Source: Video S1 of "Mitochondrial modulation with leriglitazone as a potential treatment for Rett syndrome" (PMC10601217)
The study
Rett syndrome is a neurodevelopmental disease usually caused by mutations in the X-linked gene MECP2. The authors examine mitochondrial shape, dynamics and energy production in skin fibroblasts from patients and in female Mecp2-mutant mice, and test the drug leriglitazone, a PPARγ agonist.

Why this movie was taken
It is the healthy-control example in a set of three live recordings; the others show Rett fibroblasts and leriglitazone-treated Rett fibroblasts. It shows untreated primary human skin fibroblasts from a control donor, in a single panel. Mitochondria are stained with MitoTracker Green and shown in grey (brighter means more dye signal); nothing else is labelled. Imaged live on a confocal microscope with a 63x oil objective, one frame every 0.73 s for 2 min (165 frames). The clock at top left runs from 00m00s to 01m59s; the white bar above it, which is longer in the last frame, appears to be a progress bar. The white bar at bottom right is the scale bar, 10 µm.

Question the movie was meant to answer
How do mitochondria in control fibroblasts move and change shape over two minutes, and how often do they divide or fuse?

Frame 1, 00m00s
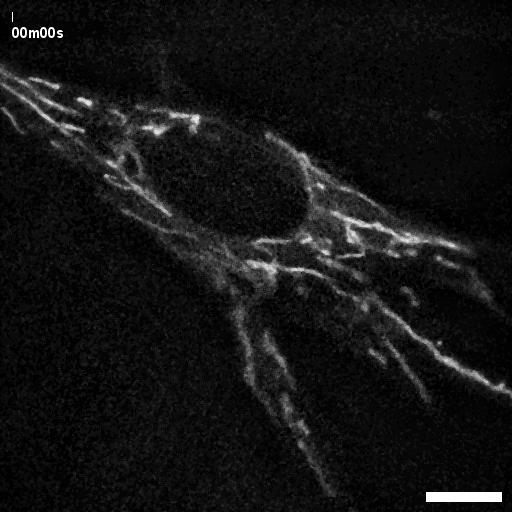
This control skin fibroblast keeps most of its mitochondria as long, threadlike tubules that run out from around the nucleus into its tapering processes. The nucleus excludes MitoTracker Green and appears as a dark oval roughly 20 µm long. In fibroblasts generally, kinesin and dynein carry mitochondria along microtubules, mitofusins and OPA1 fuse their outer and inner membranes, and DRP1 cuts them, often where ER wraps the tubule. The balance sets whether mitochondria form a connected network that shares contents or separate units that can be moved or cleared.

At the start the balance appears to favour elongation. One thread extends over 30 µm from beside the nucleus into a process, although several mitochondria lying end to end would look the same. The tubules' alignment with the processes probably reflects microtubule tracks. Shorter rods, bent pieces and a small loop lie close to the nucleus, so the population is mixed. Fainter, blurred stretches are probably out of focus, so gaps and crossings here cannot be read as divisions or fusions.

The recording will test how far these tubules move, bend, divide or join in two minutes, giving the baseline for Rett cells. The dye labels mitochondrial mass more than membrane potential, so brightness is not a measure of energy production.

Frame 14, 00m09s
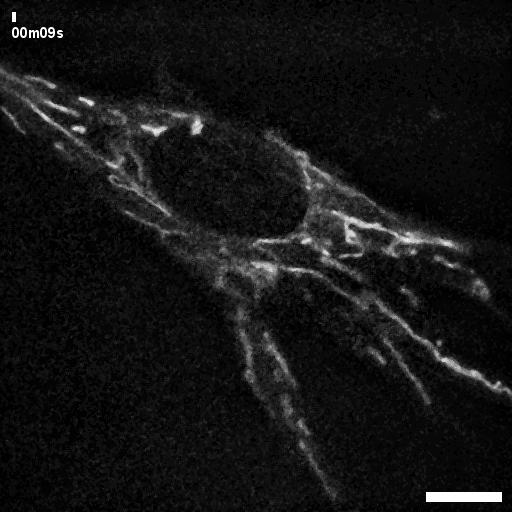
Over these nine seconds the long tubules stay anchored while a few short mitochondria change shape locally. The long thread in the process keeps its course and its small side bump, so nothing has carried it along its track. At the nuclear edge, a mitochondrion's hooked end folds into a compact knob within the first few seconds and is still folded at the end. Toward the opposite process, a short rod that had met the long tubule like a side branch draws its near end away at about 5-6 s, shortening from about 3 to 2 µm, and stays apart. It could have retracted from a simple overlap, been released by division, or tilted out of the focal plane; no pinching is visible to show DRP1-driven fission.

The perinuclear loop persists for most of the interval and looks more open only in the last frame, which a small focus shift could explain. Local bending without net travel probably reflects motors and cytoskeletal forces acting on tethered mitochondria. No division or fusion is certain yet.

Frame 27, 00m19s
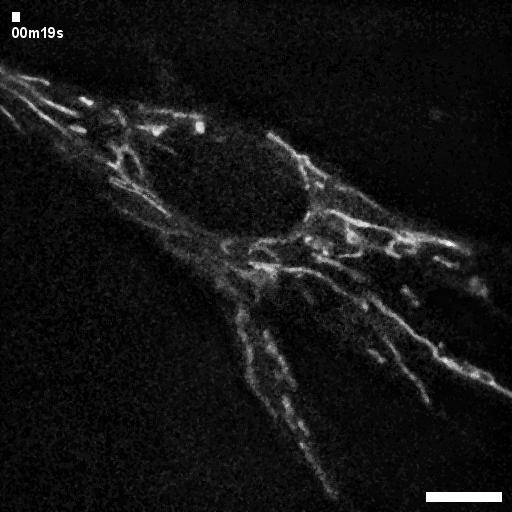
Mitochondria near the nucleus keep remodelling in place, while the long tubules in the processes hold their course. The knob at the nuclear edge unfolds again: by about 12-14 s it is drawn out into a hook still joined to its rod, and by about 18 s it has folded back into a compact body. A single mitochondrion has therefore folded, opened and refolded within twenty seconds without losing a piece, which suggests a flexible free end rather than a cut fragment. The perinuclear loop sharpens into a narrow ring over the same period. Under the nucleus, a short hook and an arched tubule emerge over several seconds, probably by bending or rising into the focal plane. The tubules along the upper nuclear edge sharpen as others fade on the opposite side, so part of this change is focus.

Farther out, the thick stretch of the long thread now resolves into two strands around a small gap. This favours overlapping mitochondria or a folded tubule over a single simple thread. Beside the nucleus, a branched tubule curls into a nearly closed ring; its tip may only be touching, since contact does not show that mitofusins have merged the membranes. No division or fusion is certain.

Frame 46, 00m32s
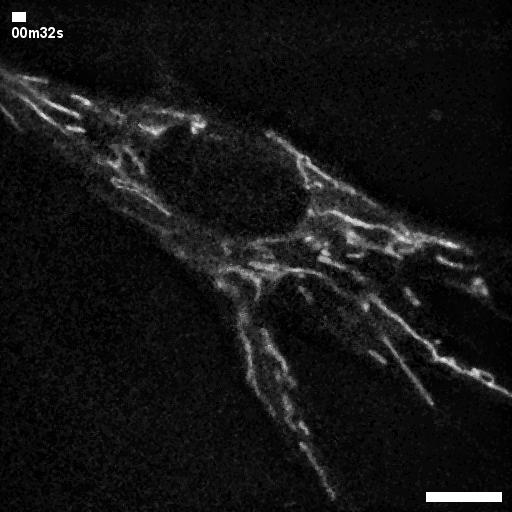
Mitochondria around the nucleus keep bending and uncurling, while the long tubules in the processes keep their positions. The narrow perinuclear ring is still closed at about 26 s, but its lower end opens by 28 s, and by 32 s it reads as separate arms in a zigzag. It was probably a curled tubule whose ends touched without fusing, although a DRP1 cut or a tilt out of focus would look similar.

At the base of the lower process, an arched tubule about 5 µm across emerges from diffuse signal from about 23 s and is sharp by 32 s. The hooks beside the nucleus fade at the end, so part of this is probably vertical movement or focus. The compact knob loosens into a small curl, which fits a folded tubule.

The double stretch in the long thread now shows a clear loop, and the thread kinks sharply beside its side bump around 26-31 s, so it is flexible even though it does not travel. A shorter tubule nearby straightens, as if pulled along its axis. No division or fusion is certain.

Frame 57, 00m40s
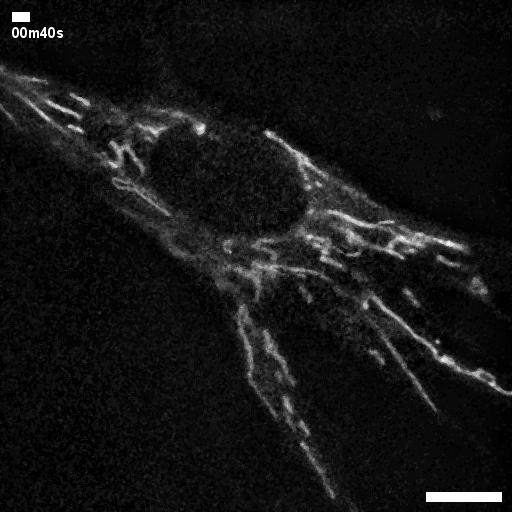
Mitochondria beside the nucleus are still bending rather than travelling, and one tubule may be loosening from its neighbours. The long tubule leaving the nucleus toward the broad process had run into a crowded cluster. From about 35-36 s a free, upturned tip lifts from its far end and stays that way through 40 s, but a fainter strand still runs from the same shaft to the cluster. The tip is therefore either a short side branch or the end of a tubule that had overlapped another. A DRP1 cut is possible, but no constriction is visible beforehand.

Next to it, a short rod curves into a hook, and a small C and a sinuous tubule sharpen beneath the nucleus, while the arch at the base of the lower process blurs. This again mixes bending with changes in depth, so the new gap in the tubule leading toward the long thread is not good evidence of division.

The loosened knob compacts again into one spot, suggesting reversible folding. The straight tubule's outer tip advances about 1 µm, perhaps by motor pulling, while the long thread holds its course.

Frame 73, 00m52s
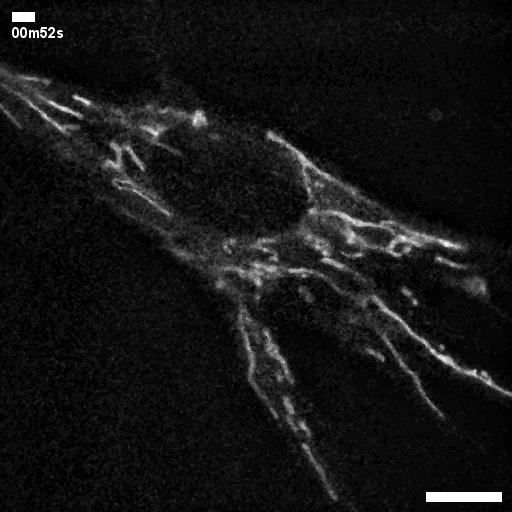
The knob at the nuclear edge comes closest so far to dividing. It opens into a tiny ring at about 45-47 s, the ring then breaks into a short bar and a round body about 1.5 µm apart at 48-50 s, and by about 50 s the two are joined again. A ring twisting so that part of it leaves the focal plane would explain this most simply. A DRP1 cut followed at once by refusion would look the same, because the dye cannot show whether the membranes were continuous.

Near the broad process, the upturned tip stays distinct until about 50 s and by 52 s curves down so that it looks continuous with its neighbour. This weakens the case for a DRP1 cut at 35-36 s and favours a tip that slides on and off.

At the edge of the nucleus, a side branch lengthens late in the interval toward the nuclear end of that same tubule, narrowing the gap from almost 3 to just over 1 µm. Motor-driven extension could do this, but the branch may simply have come into focus, and it does not yet touch. The small loop in the long thread tightens. The straight tubule's outer tip advances another 1-1.5 µm while its shaft bends, consistent with slow pulling along a microtubule.

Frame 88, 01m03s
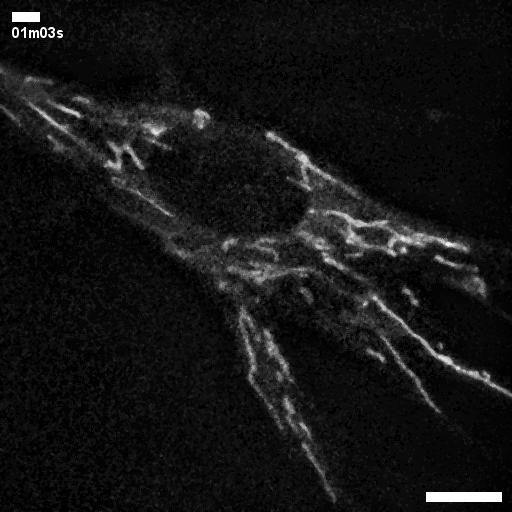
The branch at the nuclear edge never completes its approach, so there is no sign of mitofusin-driven fusion there. It hangs just over 1 µm from the neighbouring tubule at 52-54 s, draws back to about 2 µm by 57 s, and stays there. In the last frame a faint arm about 2 µm long lies over the nuclear edge and meets the branch tip. It is clear in one frame only, so it is more likely another mitochondrion touched by a brief focus shift than the branch folding back.

The knob sends out a small spot about 2 µm away at about 60 s, which merges back within a frame or two, again without a lasting fragment. Near the broad process, the upturned tip ends free of the cluster by 62 s, as the faint strand that had linked its shaft to the cluster is lost; whether it was released or left focus is not clear.

Beneath the nucleus, a tiny ring becomes a short hook by about 54 s. The arched tubule nearby loses its outer half in the last frame, probably by leaving the focal plane. The loop in the long thread opens into a small hook, while the straight tubule's outer tip falls back about 1 µm, so its advance was not sustained transport. No division or fusion is certain.

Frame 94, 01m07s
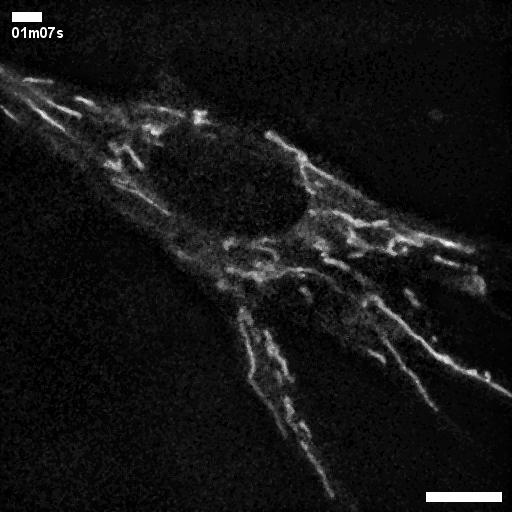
The mitochondria keep flexing in place over these four seconds. The arm over the nuclear edge is gone by about 64 s, so it was clearly visible in a single frame and left no fragment. It was probably a mitochondrion above or below the plane rather than a piece cut from the branch by DRP1. The branch itself now carries a slightly outward-bent tip that still stops about 2 µm short of the neighbouring tubule.

The arched tubule beneath the nucleus regains its outer half by about 65 s and keeps it, which supports the view that this half had left focus rather than been severed.

The knob takes a blocky shape with paired lobes at its top and base, as a folded tubule would when turned side on. On the opposite side of the nucleus, a thin rod carries a tiny loop at its outer end, clearest near 65 s; by 67 s it looks more like a narrow hairpin, another probable curling end. The long thread and the straight tubule keep their courses. No division or fusion is certain.

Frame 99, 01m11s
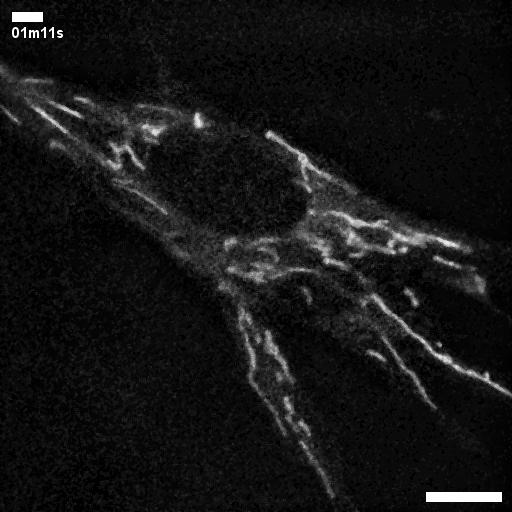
The mitochondria keep reshaping in place, and most of what looks new in the last frame comes from a brief change of depth. The long tubule in the opposite process suddenly reaches several micrometres farther toward the nucleus, a curved mitochondrion appears near the cell edge, and a short arm shows again over the nuclear edge beside the branch, while tubules toward the broad process blur. The same set of changes came for one frame at about 63 s, eight seconds earlier. Growth, transport or fusion would not come and go together across the whole cell, so these are mitochondria lying just outside the usual plane.

The lasting change is in the compact knob at the nuclear edge, which holds a blocky outline until about 69 s, then becomes angular and ends as a narrow upright body. The folded tubule is probably turning or refolding rather than dividing.

The zigzag beside the nucleus is the tubule left when the perinuclear ring opened at 28-32 s, and it has kept that form for some 40 s, which supports an uncurled tubule rather than new joining. The nuclear-edge branch still stops about 2 µm short of its neighbour, and the long thread keeps its course. No division or fusion is certain.

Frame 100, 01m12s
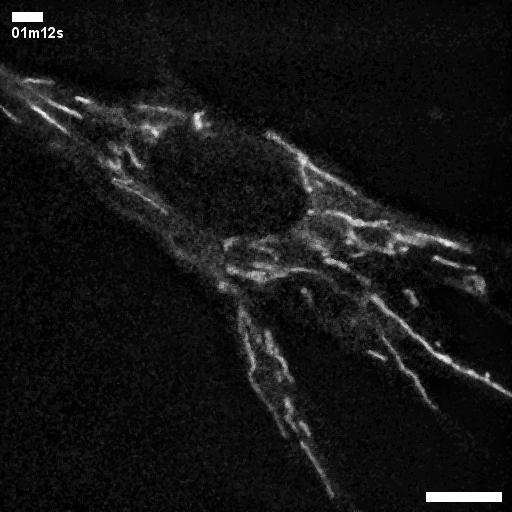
The mitochondria have not travelled in this one-second step; the brief change of depth in the last frame has reversed. The long tubule in the opposite process is back to its earlier length, the curved mitochondrion near the cell edge fades, and the short arm over the nuclear edge disappears, while tubules toward the broad process sharpen. None of these leaves a fragment, so none is evidence of DRP1-driven division. The zigzag's middle also dims in this frame although its ends stay put, again most likely because part of it dips out of focus.

The knob at the nuclear edge now shows short arms at its top and base, like a bracket. This fits a folded tubule turning or partly opening, and no piece separates from it. At the end of the broad process, a blurred patch looks like a small ring in this frame, perhaps a curled mitochondrion coming into focus.

The nuclear-edge branch still ends about 2 µm short of its neighbour, and the long thread holds its course.

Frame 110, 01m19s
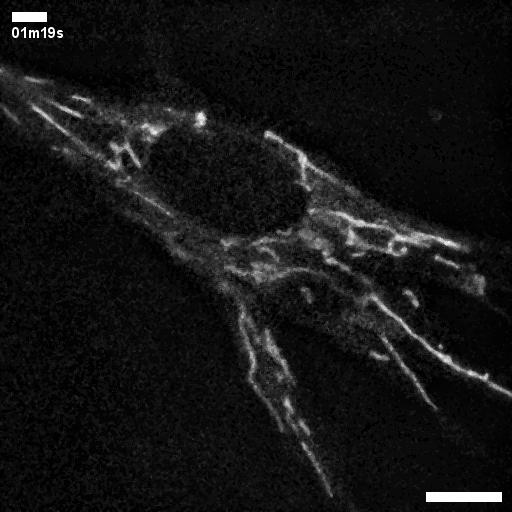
The mitochondria keep curling and relaxing without net travel, and the clearest case is the short rod beside the straight tubule. At about 74 s it bends within one frame, under a second, into a shallow U whose end swings up against the straight tubule. It holds this bend for about four seconds and has nearly straightened by 79 s. The sudden bend suggests that one end was pulled, perhaps by a motor or by snagging on its neighbour; touching is not evidence of fusion, because the rod comes away whole.

The knob at the nuclear edge draws in its arms by about 75 s and stays a compact spot. In the cluster toward the broad process, a lumpy end closes into a clear curl by 79 s. The straight tubule loses its kinks while its outer tip stays put, as if slack were taken up between tethered ends. On the opposite side of the nucleus, the hairpin opens into a hook around 77-78 s, then is no longer distinct.

In the last frame the long tubule in the opposite process again looks several micrometres longer and the knob's rod dims. This displaced view has now come at 63, 71 and 79 s, a regular beat that points to the focus rather than the cell. No division or fusion is certain.

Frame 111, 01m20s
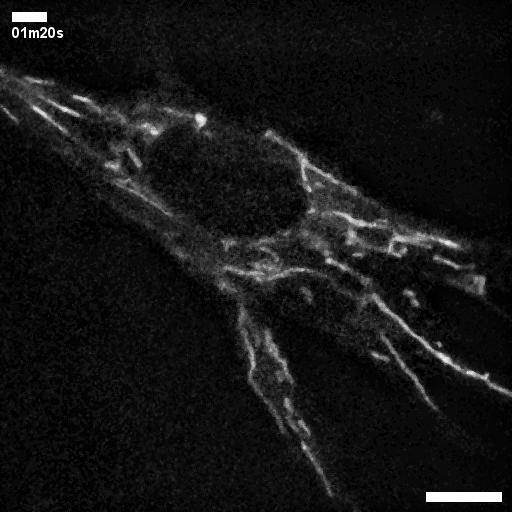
The mitochondria stay in place over this roughly one-second step, and the displaced view of the last frame reverses. In the opposite process, the long tubule drops from about 13 to 6 µm. Several micrometres vanish too quickly for retraction, and a DRP1 cut would leave the severed part visible, so that stretch most likely left the focal plane. The zigzag beside the nucleus also dims in its middle, while the tubule along the lower nuclear edge and the arch beneath the nucleus sharpen.

The thin strand leading from the knob toward the opposite process regains its signal. It is the rod whose hooked end folded into the knob in the first seconds, and it has lain along the same line since then, dimming most in the displaced frames. Its persistence supports reading the knob as the curled end of a longer tubule rather than a self-contained mitochondrion, although one plane cannot show that the two are continuous. The long thread holds its course, and no division or fusion is certain.

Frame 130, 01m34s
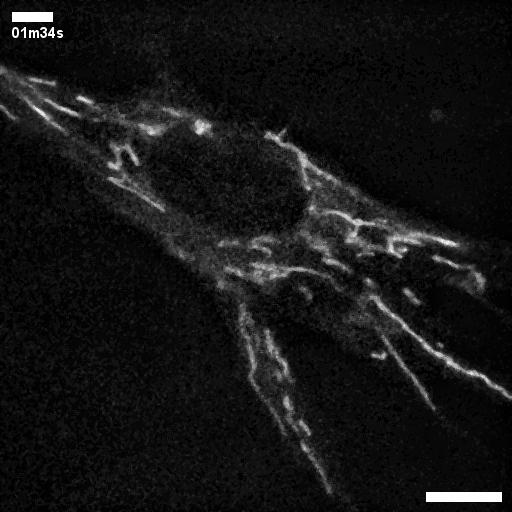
The mitochondria go on bending and uncurling in place, and the free tip of a tubule at the nuclear edge sends out a side spur. The spur starts at about 89 s and reaches 1.5-2 µm by 94 s, making the tip look forked. A motor may be drawing out the membrane, as kinesin-1 does when it extends thin mitochondrial tubules in other cells (PMC7478960), but a short mitochondrion crossing the tip would look the same.

The short rod beside the straight tubule bends again from about 81 s, tightens into a compact cup at 84-88 s, and has partly relaxed by 94 s. The small ring in the cluster toward the broad process opens into a hook. Such reversible curling needs no DRP1 cut. The knob dims and loosens into a lumpy body, showing two lobes side by side at about 88-92 s before drawing together.

The long thread keeps its course and the small spot at its side, but loses the short spike farther out that was left from its earlier loop, probably drawn in or tilted out of view. The tubule leading toward the thread shows a gap; without visible pinching, depth change remains as likely as division. No fusion is certain.

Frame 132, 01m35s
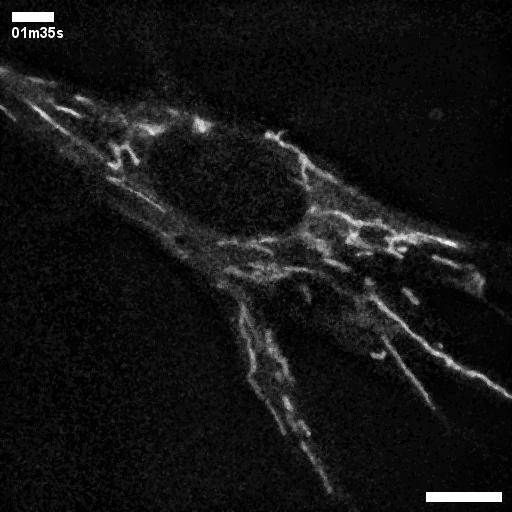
The mitochondria hold their positions over this roughly one-second step. In the opposite process, the inner end of the long tubule reaches about 6 µm farther toward the nucleus within a single frame, almost to the zigzag, while the stretch nearest the process tip dims. Motors typically move mitochondria at about 1 µm/s or less, so this is neither transport nor growth. The same stretch has appeared for one frame at about 63, 71, 79 and 87 s, so this is the fifth return of an eight-second beat. A regular rhythm that affects the whole cell at once is best explained by the focal plane being displaced, not by DRP1 or mitofusins.

The zigzag stays sharp and nearly unchanged, and the forked tip at the nuclear edge keeps its spur, making a momentary crossing by another mitochondrion a little less likely. The knob draws together into an angular body, continuing its reversible folding. The long thread and the spot beside it persist. No division or fusion is certain.

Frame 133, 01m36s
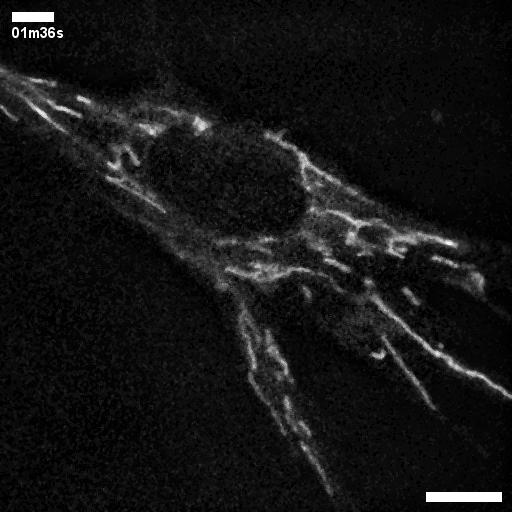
The mitochondria keep their positions over this roughly one-second step, and the depth shift of the last frame reverses. In the opposite process, the inner 6 µm or so of the long tubule is lost again while the tubules nearest the process tip sharpen. A stretch that appears and disappears within single frames, with no severed piece left behind, is leaving the focal plane rather than being cut by DRP1. The zigzag's middle dims while its ends stay put, so its apparent break-up has the same likely cause.

The rod leading from the knob toward the opposite process, which had dimmed in the displaced frame, is clear again along its usual line. The knob and this rod have kept the same relation since the start, which fits a longer tubule with a curled end, though two touching mitochondria are still possible.

The forked tip's spur is fainter but present, and the arch beneath the nucleus sharpens. The long thread holds its course, and no division or fusion is certain.

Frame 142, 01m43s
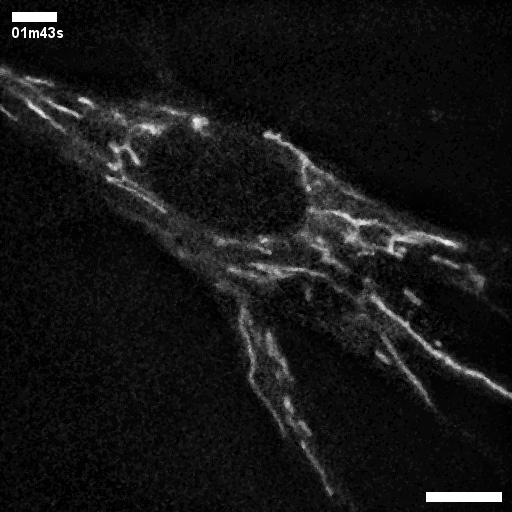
The mitochondria keep bending and straightening without net travel, and two small features relax. The spur on the tip at the nuclear edge shrinks within about 3 s, leaving a blunt, unforked end by 103 s. A short protrusion may have been drawn back in, or a small mitochondrion may have swung out of focus; because it lasted only about ten seconds in all, it gives no sign of lasting branch growth.

The cup beside the straight tubule holds its curl until about 100 s, then opens into a short rod by 102-103 s. The same rod had bent at 74 s, nearly straightened by 79 s and tightened at 84 s, so it has now curled and uncurled twice as one unit, with no sign of a DRP1 cut.

Beneath the nucleus, the thickened arch now reads as two partly overlapping strands, so it was probably neighbouring or folded tubules rather than one that has just split. The zigzag looks branched, but its earlier fading makes fusion unproven. The long thread and the spot beside it persist.

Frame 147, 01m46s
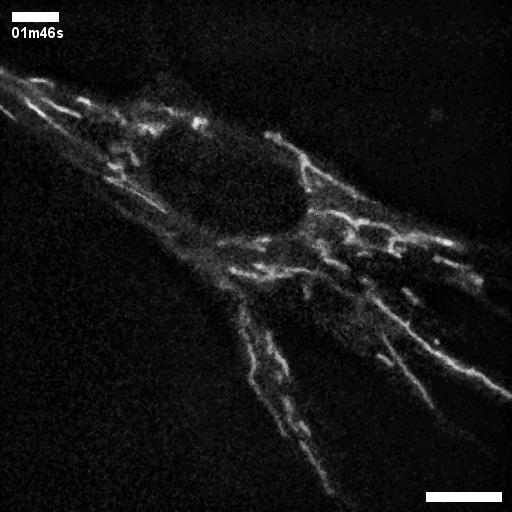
The mitochondria stay in place over these three seconds, but the paired strands beneath the nucleus swap which one appears connected. At 103 s the upper strand seemed to run into the tubule leading toward the broad process. By about 105 s the lower strand sharpens and takes over that continuity, leaving the upper one as a short piece lying against it. Real exchange of partners would need a DRP1 cut and a fusion almost together, with no visible pinching or released end, so two overlapping tubules shifting slightly in depth are more likely.

The zigzag's branched outline fades within a frame, then part of it briefly returns as a hook, so the branching gives no evidence of fusion.

At the nuclear edge, the forked tubule's outer arm brightens while the inner one stays attached, which makes a real branch plausible. The former cup remains an uncurled rod, and the long thread keeps its course. No division or fusion is certain.

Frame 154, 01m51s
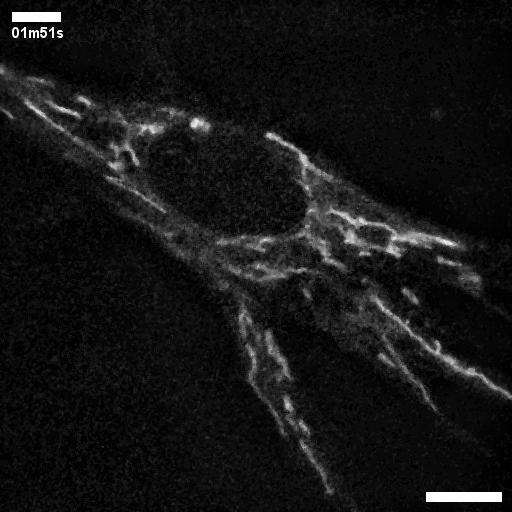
The mitochondria hugging the nucleus come into contact, more convincingly than in the near approach around 52 s. The inner arm of the forked tubule, which had stopped about 1.5 µm short of its neighbour, reaches that neighbour's nuclear end by about 109 s and looks continuous with it for about two seconds. Closing that gap in about two seconds is within what a motor could do. By the last frame the gap is about 1 µm again, so the contact was brief. In other cells mitochondria can fuse and part again shortly afterwards (PMC3359327), so touching, transient fusion and chance overlap all remain possible.

The last frame also carries the recurring depth shift: the outer arm loses much of its visible length and the long tubule in the opposite process regains its inner stretch, so these are not growth or cutting. The neighbour's nuclear end has faded, leaving a gap that may have the same cause.

Farther out, the spot beside the long thread joins it as a small hooked bump at about 109 s, supporting an attached protrusion. The thread and the straight tubule become wavier while keeping their courses, as if slackening. The knob now shows a dimmer second lobe beside the first.

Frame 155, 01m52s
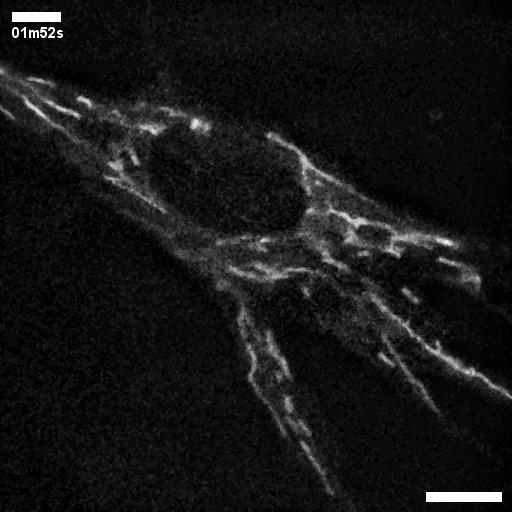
The mitochondria keep their places over this roughly one-second step, and the contact at the nuclear edge is not maintained. The forked tubule's inner arm now ends about 1.5 µm short of the small bright piece at its neighbour's nuclear end. The meeting at 109-111 s was probably a touch or overlap, although a transient fusion that has already come apart cannot be excluded, because the dye does not report mixing of contents. Meanwhile, the outer arm regains roughly 6 µm along the cell edge, too fast for motor-driven extension. It had left the focal plane rather than shortened, and its return from the same fork strengthens the case for a real branch.

The end of the displaced view also explains why the long tubule in the opposite process loses its inner stretch again and the tubule along the lower nuclear edge fades where it approached the arm, while the paired strands beneath the nucleus sharpen. The long thread holds its course with its hooked bump, and no division or fusion is certain.

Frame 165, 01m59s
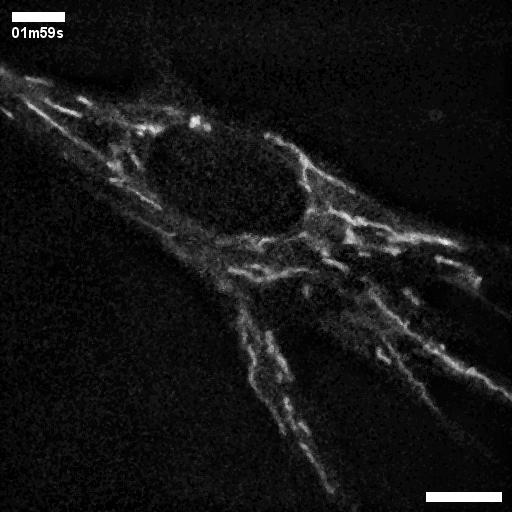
The mitochondria end the recording flexing in place around anchored tubules, but the knob at the nuclear edge now looks like two bodies. A brighter and a dimmer lobe, hinted at since about 107 s, lie about 1.5-2 µm apart at the end with dim signal still between them. It also showed two bodies at 48-50 s and closed up again, so refolding is as likely as division, and the movie stops too early to tell.

In the cluster toward the broad process, the clear loop beside the long tubule flattens from about 115-116 s, probably a bent tubule relaxing, with no sign that it was cut. The rod beside the straight tubule starts to bend once more. The long thread and the straight tubule stay in place but turn wavy and uneven, and the thread has lost about a quarter of its signal since 102 s while the field as a whole has not dimmed; slackening with drift out of focus is the likeliest cause. The opposite process's long tubule again gains its inner stretch in the last frame, on the eight-second beat of the depth shift.

Over two minutes, this control cell shows frequent reversible bending and touching, little net transport, and no certain division or fusion. A single plane and short recording could miss such events, so this does not establish their rate.

